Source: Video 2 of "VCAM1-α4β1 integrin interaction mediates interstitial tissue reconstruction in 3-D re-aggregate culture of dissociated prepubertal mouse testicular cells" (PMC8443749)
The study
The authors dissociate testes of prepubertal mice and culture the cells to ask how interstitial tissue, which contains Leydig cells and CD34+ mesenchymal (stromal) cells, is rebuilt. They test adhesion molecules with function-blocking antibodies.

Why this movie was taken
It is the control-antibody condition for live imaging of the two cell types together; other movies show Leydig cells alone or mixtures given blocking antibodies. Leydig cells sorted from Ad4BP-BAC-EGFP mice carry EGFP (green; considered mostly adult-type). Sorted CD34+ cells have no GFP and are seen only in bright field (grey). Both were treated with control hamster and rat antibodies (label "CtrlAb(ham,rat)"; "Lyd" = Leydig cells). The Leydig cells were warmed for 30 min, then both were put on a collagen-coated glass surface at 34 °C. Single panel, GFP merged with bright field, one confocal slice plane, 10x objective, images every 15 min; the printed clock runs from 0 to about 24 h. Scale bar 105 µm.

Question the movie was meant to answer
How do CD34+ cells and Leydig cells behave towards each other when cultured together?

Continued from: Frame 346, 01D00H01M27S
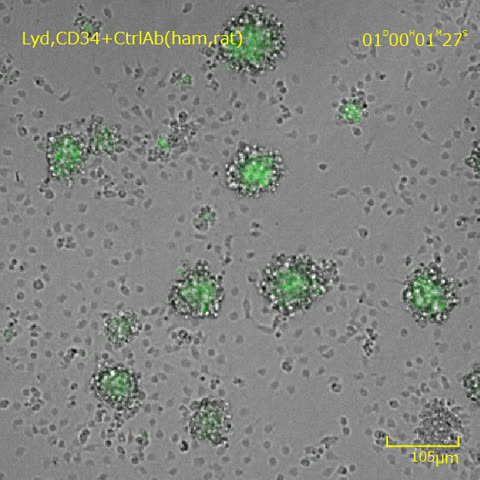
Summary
Leydig and CD34+ cells normally share the testis interstitium. Here dissociated cells rebuild contacts with adhesion presumably unblocked. At 0 h, EGFP-positive Leydig cells already lay in ragged clumps among mostly round EGFP-negative cells, so first adhesion preceded imaging. Over about the first 10 h, the clumps pulled in projections, folded and sometimes broke or rejoined, probably because cell–cell adhesion and actomyosin tension exceeded a weak grip on collagen. Between 11 and 13 h several became round or oval, with EGFP-rich cores and EGFP-poor rims. The small upper-right pair, linked by EGFP-negative cells from about 3.5 h, joined around 12 h. A small pair beside the left-hand aggregate merged shortly after 20 h, and the upper aggregate's two cores joined by 21.5 h. Meanwhile EGFP-negative cells, presumably CD34+, spread patchily. From about 7.5 h some near aggregates sent processes to them: two cells reached the upper aggregate's rim at 12–13.5 h, one spindle held that rim for about 8 h, and a cord from cells below met the heart-shaped aggregate as its rim became pointed (17–19 h). Most stayed outside.

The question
The movie answers partly. Leydig-rich clumps containing many EGFP-negative cells compact and fuse, and nearby EGFP-negative cells extend processes to them, hold on and occasionally join. This agrees with a review by the study's lead author, which describes Leydig cells inside, CD34+ cells outside, and CD34+ cells approaching and entering by VCAM1-dependent chemotaxis (PMC9455925). In this movie the approach is local: across all tracked EGFP-negative cells, average drift toward aggregates is at most about 0.6 µm per 2 h. Core–rim layering is weaker evidence. EGFP-poor rims also form in the Leydig-only control, and EGFP signal in this plane fell by about 60%, so some rim cells may be dim or out-of-plane Leydig cells. Compaction also occurs in Leydig-only cultures and under VCAM1 or integrin antibodies, so it does not require CD34+ cells and is not abolished by those antibodies. A CD34 label would settle who forms the rim.

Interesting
1. The nearly EGFP-free clump near the scale bar stayed a broad, granular patch through 24 h while Leydig-rich clumps rounded. Leydig cells may supply the cohesion or tension for compaction. Confidence is low to moderate, from one clump partly covered by the scale bar. Varying the cell ratio and imaging labelled CD34+ cells in depth would test this.

2. The left-hand aggregate and its neighbour touched rims at 24 h without joining cores, whereas the upper aggregate's cores fused. An EGFP-poor rim might slow fusion, or contact may have been too recent; CD34+ processes are instead reported to link aggregates before they merge (PMC9455925). In the integrin-antibody movie one touching pair still had separate cores after more than 10 h. Confidence is low; pairing aggregates with and without CD34+ cells and imaging longer would decide.

3. Several loose EGFP-negative groups present at 0 h gave way to scattered, flatter cells by 13–24 h. Substrate grip may outweigh mutual adhesion, perhaps with contact repulsion. Confidence is moderate for the dispersal and low for the cause; division or late settling could contribute. Nuclear tracking and varying collagen density would test it.

